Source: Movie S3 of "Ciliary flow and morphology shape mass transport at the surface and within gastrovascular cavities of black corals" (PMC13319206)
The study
The authors compare two black corals (Antipatharia) collected off Gran Canaria, the unbranched, whip-like Stichopathes sp. and the bushy Antipathella wollastoni. They ask how colony and polyp shape, together with cilia, relate to water flow, particle movement and oxygen exchange.

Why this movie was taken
It is part of the description of small-scale flow around polyps. It shows the mouth opening region of Stichopathes sp. in a living, untreated fragment, as a single colour transmitted-light view. It was probably taken on the microscope used for the paper's colour observations (differential interference contrast, 10x to 63x), but this is not stated for this movie. No fluorescent label is described for it; small particles in the water serve to show movement, and their identity is not stated. The colours are not described as reporting anything. There are no labels, clock or scale bar; frame interval, playback speed and magnification are not given. Many frames are repeats (about 352 distinct of 1054).

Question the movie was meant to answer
How, if at all, do particles move in relation to the mouth opening?

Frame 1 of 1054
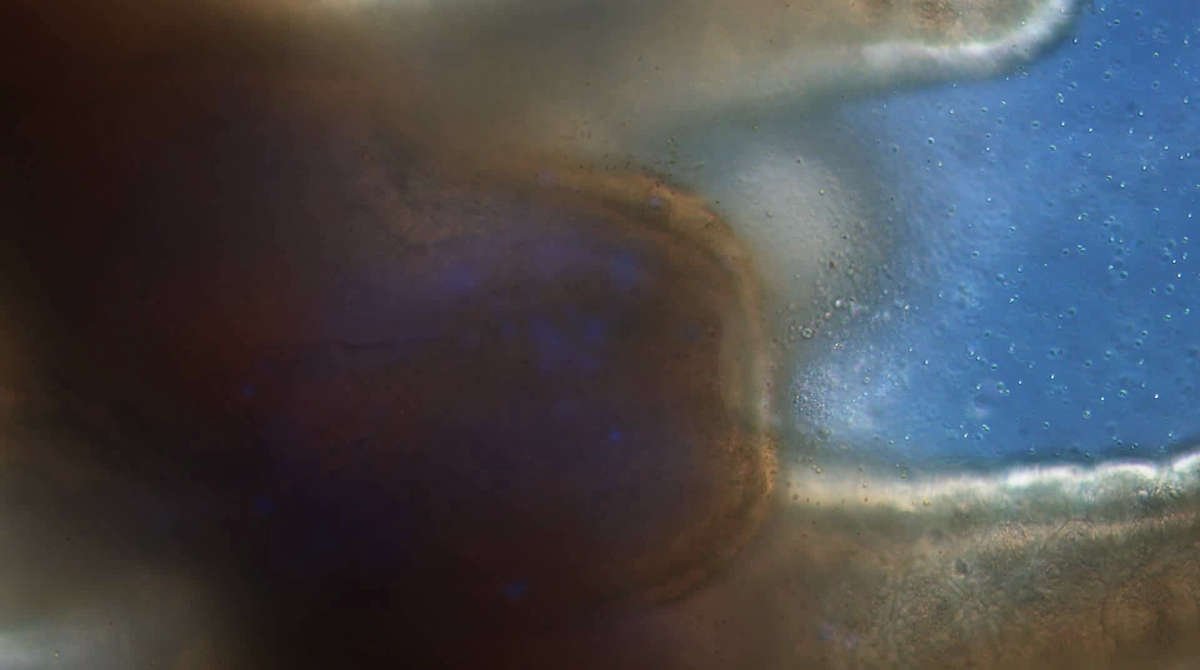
A black coral polyp feeds and exchanges water through a single mouth, carried on a raised oral cone and ringed by six unbranched tentacles. The large, dense, rounded body here is probably that cone, so thick that little light passes through it, with a paler rim that is probably its outer epithelium. The two translucent, bumpy-edged arms flanking the open water are probably tentacles; the bumps would fit the stinging-cell clusters known from antipatharian tentacles. The mouth itself is not clearly resolved, and most likely lies at or near the rim facing the water.

In anthozoans generally, cilia on the surface and pharynx drive water and mucus across the polyp and through the mouth, bringing in food and oxygen and clearing waste, while muscles open and close the mouth. The movie asks whether particles near the mouth are drawn in, expelled or circulated.

At this moment, fine particles are scattered through the water between the tentacles and crowd into a granular patch just off the rim. That crowding could reflect ciliary recirculation, trapping in mucus, or material leaving the mouth. One still frame shows neither direction nor ciliary beating, so flow remains to be established.

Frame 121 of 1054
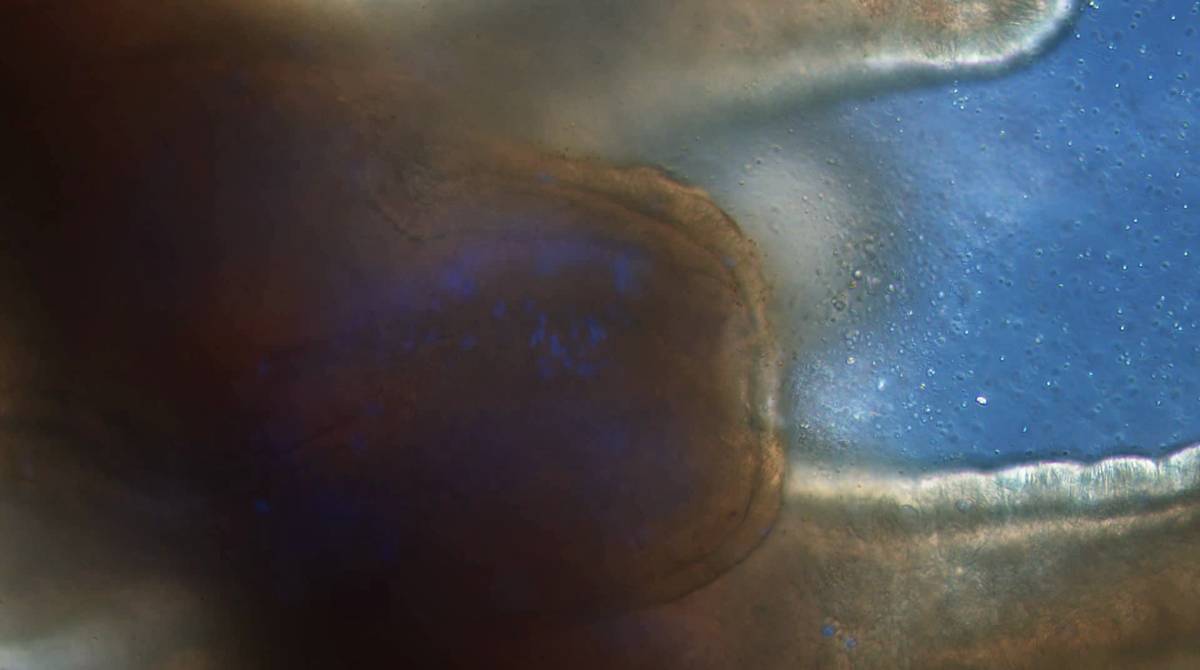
The polyp is already losing particles outward from its oral cone, while the open water farther out drifts steadily toward and past the tip of the upper tentacle. A chain of rounded grains just off the cone's rim advances away from it, quickly at first and at about a third of that pace by the end, as if an earlier release were dying down. The open-water specks keep their pace as the grains by the rim slow, so a second drive is probably at work, such as cilia along the tentacles or water moving through the dish.

The larger grain near the lower tentacle hardly moves because it sits in slack water; specks around it creep up and even slightly toward the cone before joining the main drift. The fine granular patch beside the cone also stays almost in place. In stony corals, surface cilia stir vortices and carry particles toward or away from the mouth (PMC7200650), but no ciliary beat is resolved here.

The new focal plane shows fine stripes at right angles to the lower tentacle's edge, consistent with tall epidermal cells and possibly elongated stinging capsules. The cone's rim resolves into nested contours, probably folds of the lip; its slight change in outline cannot be separated from refocusing.

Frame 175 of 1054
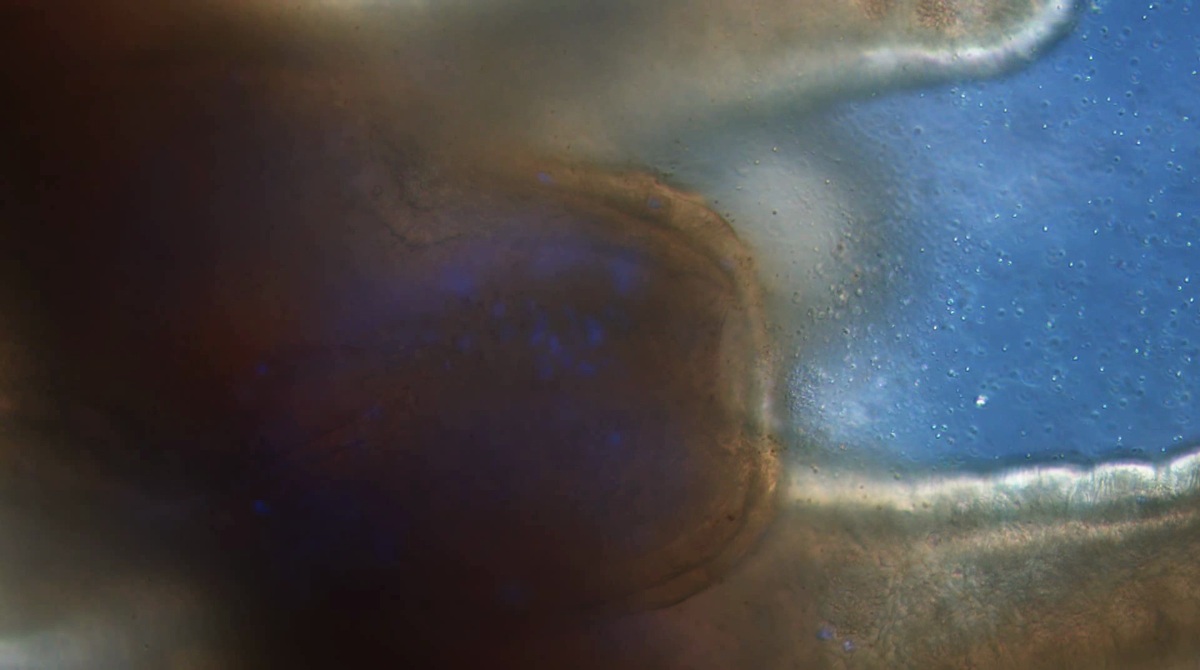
The polyp's release of particles has almost stopped: grains just off the cone's rim now advance little or not at all, apart from the small in-and-out shifts that come with refocusing. The open water has not stopped. Specks between the tentacles still stream toward the upper tentacle's tip and out beyond it, at least as fast as before, so this wider drift does not depend on outflow at the rim. Cilia on the tentacles could maintain it, and so could water moving through the dish.

The larger grain still holds its place in the slack water by the lower tentacle, changing its appearance only with focus. The fine, closely packed granularity beside the cone also stays put and may be a tissue surface at another depth, perhaps a tentacle base or lip, with particles or mucus resting on it.

The cone and tentacles keep their positions, with no clear contraction or mouth opening; the softer tentacle surface and altered lip contours fit a shifted focal plane.

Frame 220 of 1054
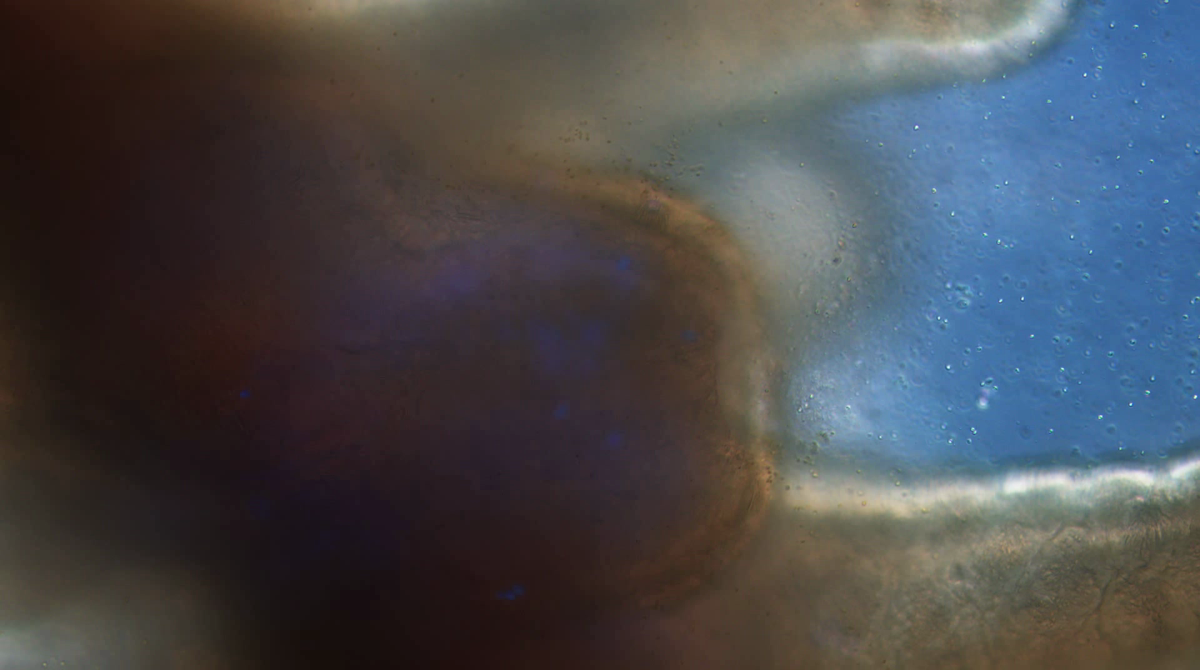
The polyp remains in a lull at its mouth region: a short row of rounded grains off the cone's rim barely advances, and no new material is seen leaving the lip. The wider current between the tentacles goes on, carrying specks toward and past the upper tentacle at a pace close to before. The two movements are therefore separate, one variable and tied to the rim, the other continuous. The larger grain stays in the slack water near the lower tentacle.

Focus drifts before settling on a new plane, so specks that merely appear or fade there are not arrivals or departures. That plane brings out dark grains over the upper shoulder of the cone and the adjoining tentacle base, probably on tissue, in a mucus film or on the glass. The packed granularity beside the cone softens, which fits a surface at another depth, though it does not prove it.

The lower tentacle shows fine branching lines, perhaps creases in its surface. The cone and tentacles show no evident opening or contraction, and ciliary beating is not resolved.

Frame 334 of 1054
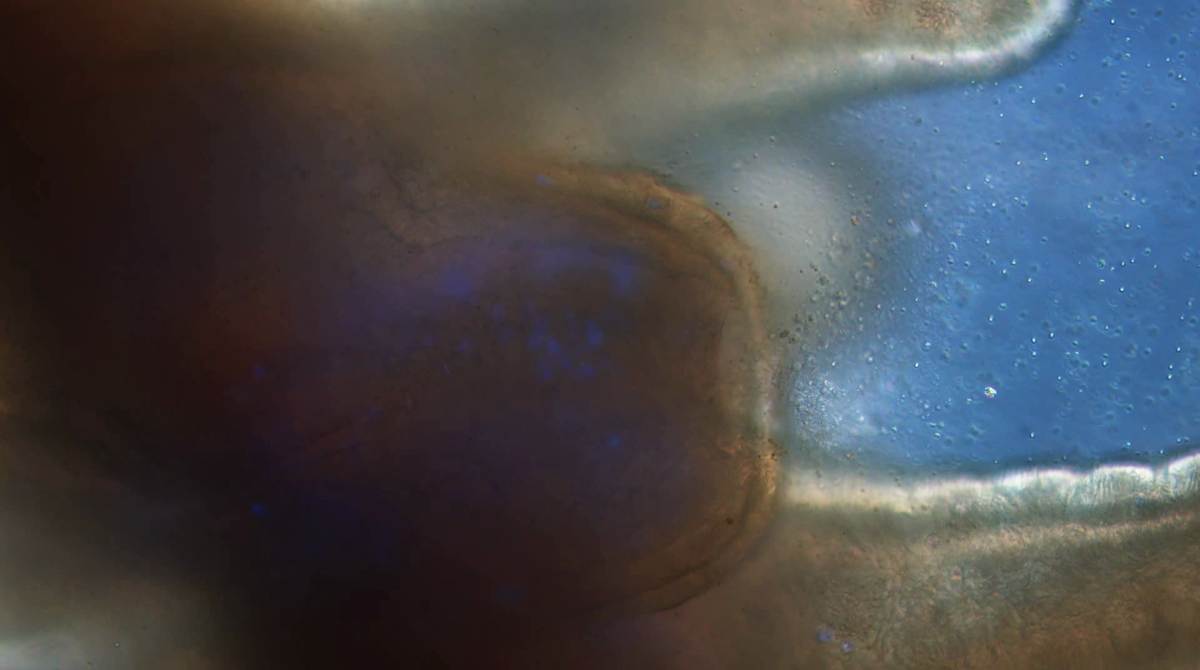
The polyp starts releasing particles again. From about frame 230, small dark grains and then groups of rounded bodies appear at one short stretch of the cone's rim and move off it, outward and toward the upper tentacle. They leave fast and slow down within a short distance, queuing behind those already out. That deceleration is expected when a small outflow spreads into wider water. By the end, a file of dark grains stretches from the rim into the water, its newest members still against the lip.

The mouth probably lies at this stretch of rim, since fresh material keeps coming from the same place. Surface cilia gathering grains there from below the focal plane could imitate this. The wider current past the upper tentacle continues, while the larger grain, in slack water, has only begun to shift.

The fine granularity beside the cone returns in place as focus shifts, which favours a fixed surface or material held on one. The lower tentacle again shows its cross-striped layer, with a line beneath it that is probably the border between epidermis and mesoglea. No contraction is evident.

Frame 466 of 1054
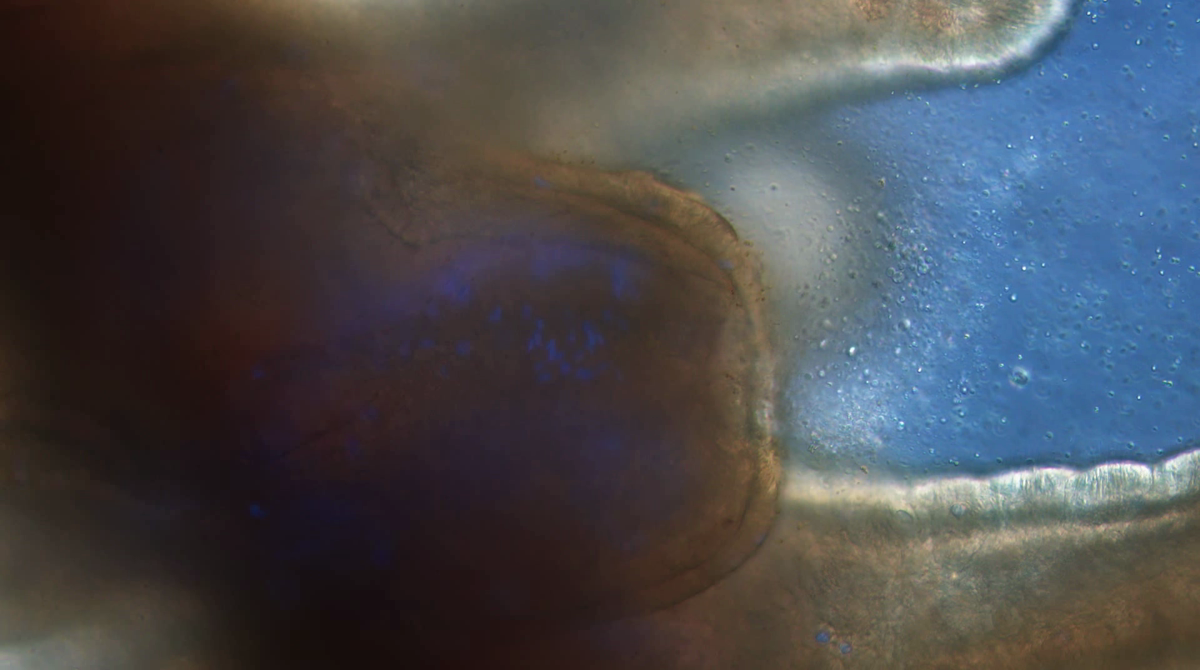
The polyp's outflow surges. From about frame 365 particles spray away from a short stretch of the cone's rim in a wide fan, and grains a little way out move about three times as fast as just before. Their paths trace back to the pale part of the lip, where small dark and bright grains repeatedly appear against the tissue and then shoot into the water, slowing as they spread. The wider current past the upper tentacle also speeds up, by more than half, and the larger grain is now carried outward and toward that tentacle. The outflow has become strong enough to move water well beyond the mouth.

The cone, its rim and the tentacles stay still, so neither stage drift nor a visible contraction explains the surge. A fan spreading from one place fits expulsion through the mouth far better than creep of water in the dish. Cilia in the pharynx could drive it, as could a squeeze of the gut cavity farther down the polyp; neither is visible, and the opening itself is not resolved.

Coarser rounded grains now travel across the area of the granular patch, hiding its fine texture.

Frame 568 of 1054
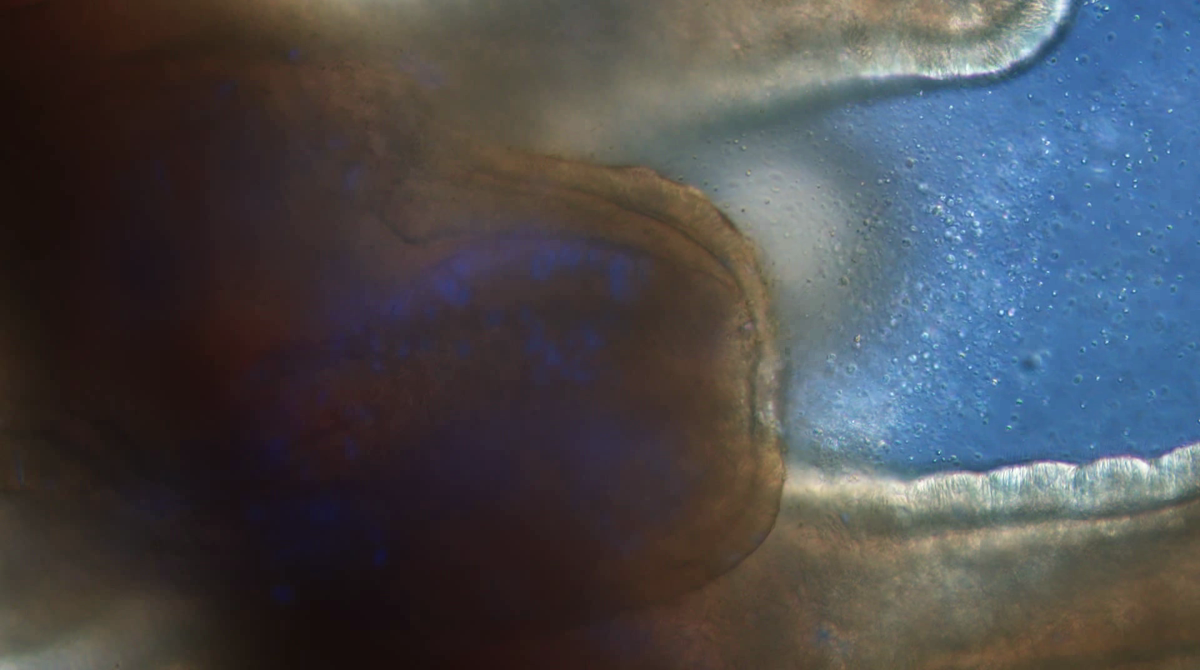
The polyp keeps expelling material in the same strong fan, past its peak but with no reversal anywhere in it. Grains go on emerging at the pale stretch of the cone's rim, among them single dark bodies that dash away and lose most of their speed over a short distance. Farther out, the released grains have merged into a crowded belt that stretches into the open water and bends toward the upper tentacle. The belt moves somewhat more slowly than during the first surge, though the current beyond it is nearly as fast. The larger grain first heads outward and then more toward the upper tentacle.

Continued supply from one place rules out a single brief twitch and makes sustained release through the mouth the likeliest reading. Pharyngeal cilia could sustain it, as could slow emptying of the gut cavity under muscle or elastic pressure. The supply clears particles, and presumably used water, away from the polyp.

The nested lip contours sharpen with focus; no clear change in the width of the mouth can be told from that. The tentacles do not contract.

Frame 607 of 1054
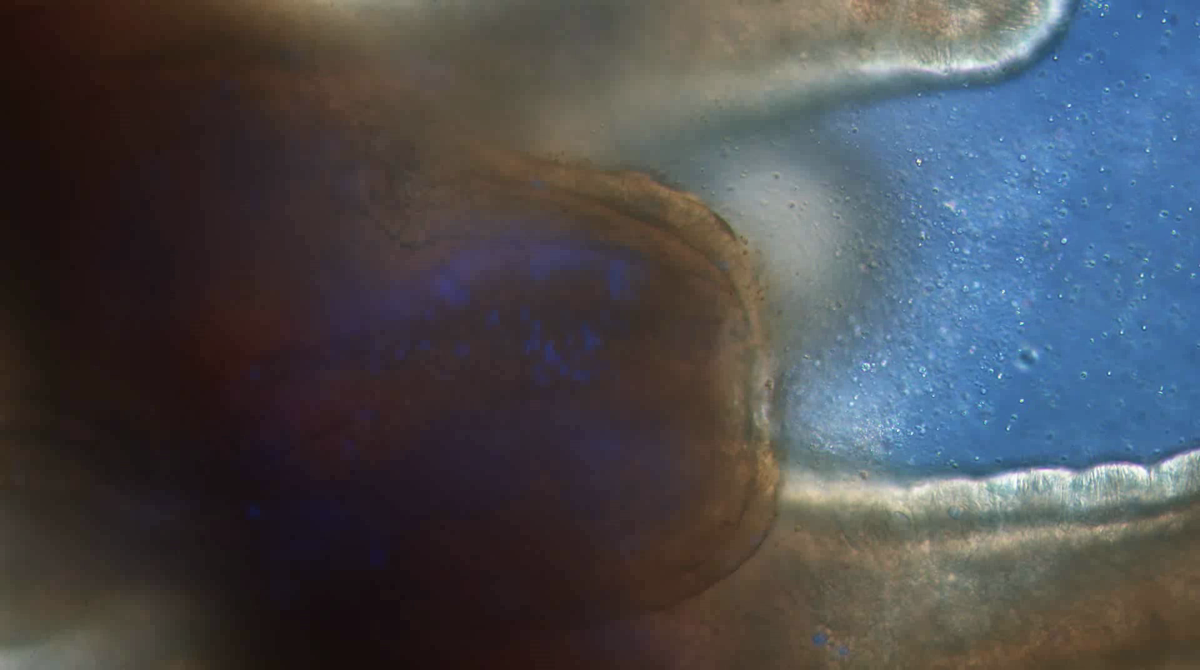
The polyp's outflow weakens but does not stop. Early in the interval, a dark grain just off the cone's rim still races outward, several times faster than the belt ahead of it. The belt itself slows to roughly two thirds of its earlier pace, and the current past the upper tentacle slows too. The larger grain, at the edge of the moving water, now only creeps toward that tentacle. Fewer grains seem to leave the lip than before, so the supply behind the belt is thinning.

The gradual fall suits a dwindling release, from slower cilia or a gut cavity that has partly emptied, better than an abrupt closure of the mouth. Speed still drops with distance from the rim, as in a jet spreading into open water.

A large focal change in mid-interval softens the belt, so that does not show dispersal. It also brings out dark grains on the cone's upper rim, which hold their places and probably lie on the epithelium. The tissue shifts little beyond what refocusing produces, and ciliary beating is not resolved.

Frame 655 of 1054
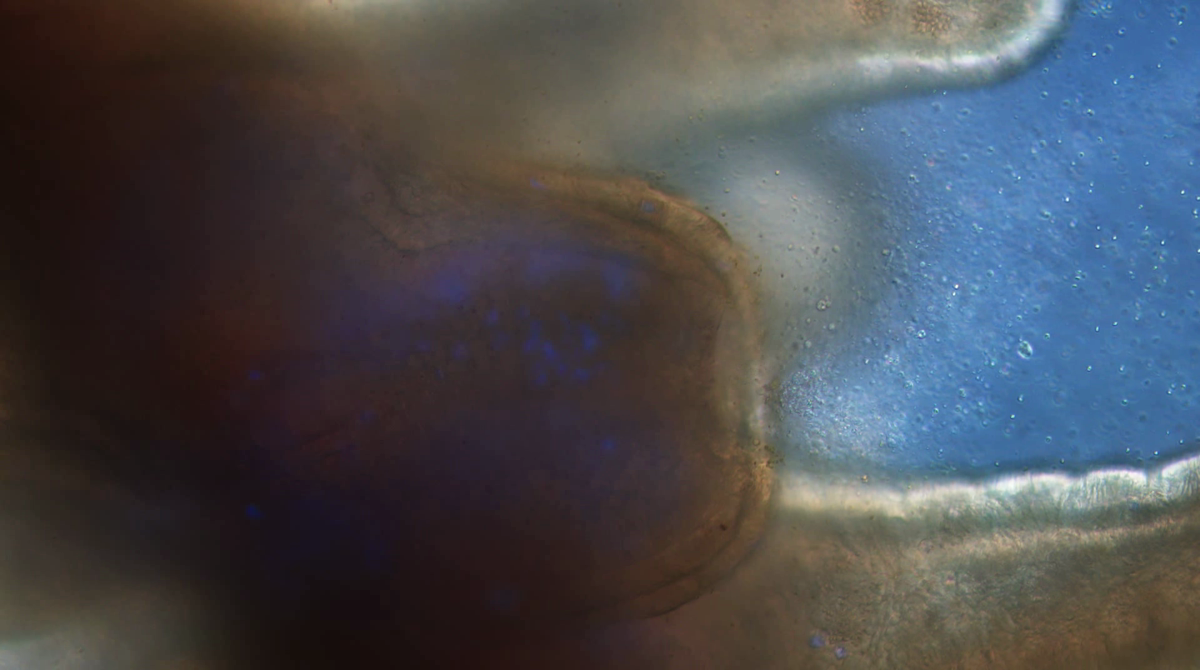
The polyp is still releasing material, now at a lower rate. A round dark body appears against the pale lip at about frame 623, moves off fast, loses half its speed within a short distance and resolves as a small cluster of granules. Other rounded grains follow from the same place. The belt farther out advances at less than half its peak pace, and the open water still streams toward and past the upper tentacle at much the same rate as before the surge. The outflow has therefore slackened rather than died away.

The larger grain moves only slightly toward the upper tentacle because it now lies beside the main stream. It resolves as an elongated body with internal structure, perhaps a cell or protist, though it shows no clear swimming and the shape changes with focus.

A cluster leaving the lip whole suggests sticky material, such as mucus-bound waste or food remains, but its make-up is not reported. Beside the cone, the patch's fine texture sharpens with focus; its overall position is kept. The opening of the mouth is not resolved, and no inflow is seen.

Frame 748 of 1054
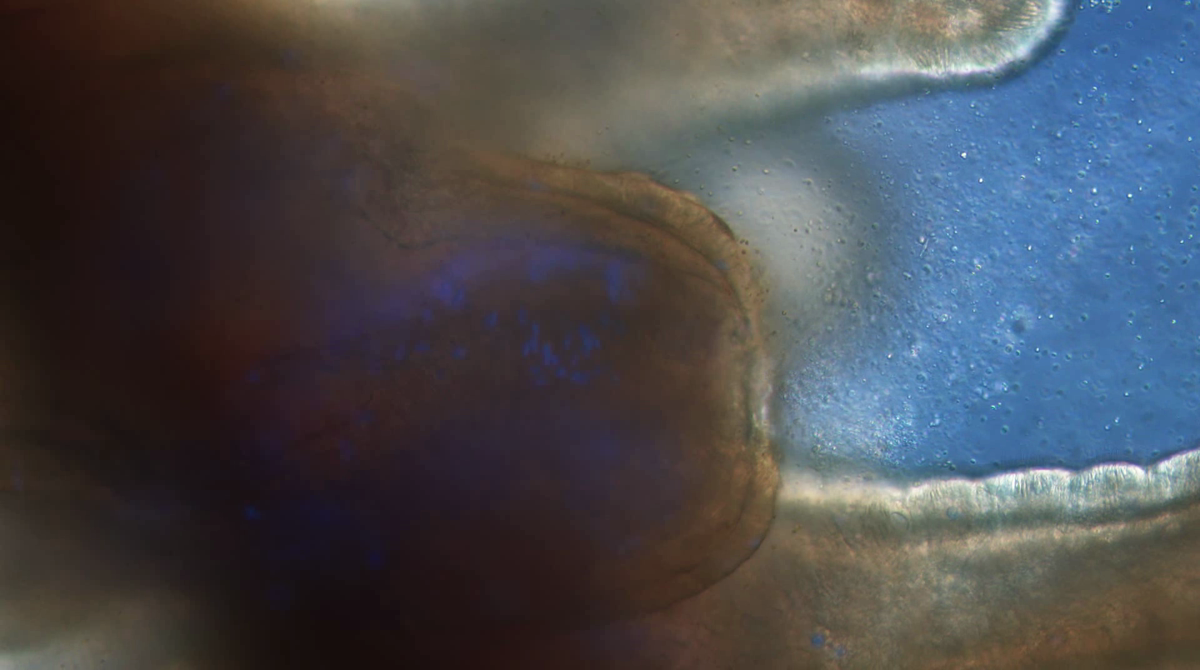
The polyp goes on releasing particles at a moderate rate. Groups of small grains show against the pale lip, for example around frame 691, then spread outward and join the belt, which quickens a little toward the end. They still leave fast and slow with distance, so the supply from the rim remains the main drive close to the cone.

Farther out, the water turns more steeply toward the upper tentacle and flows on past its tip. The larger grain, which lies where the two movements meet, heads toward that tentacle and leans slightly back toward the cone. That lean could mean that the outflow draws neighbouring water in beside it, as jets do, but it is small and no closed loop or entry into the mouth is seen. Cilia on the tentacles or water moving through the dish could also bend the path.

The larger grain's blurring comes with a focus change, so it need not have sunk or risen. The granular patch keeps its position although its texture creeps faintly outward, suggesting some loose material over a fixed surface. The cone shows no clear contraction or opening.

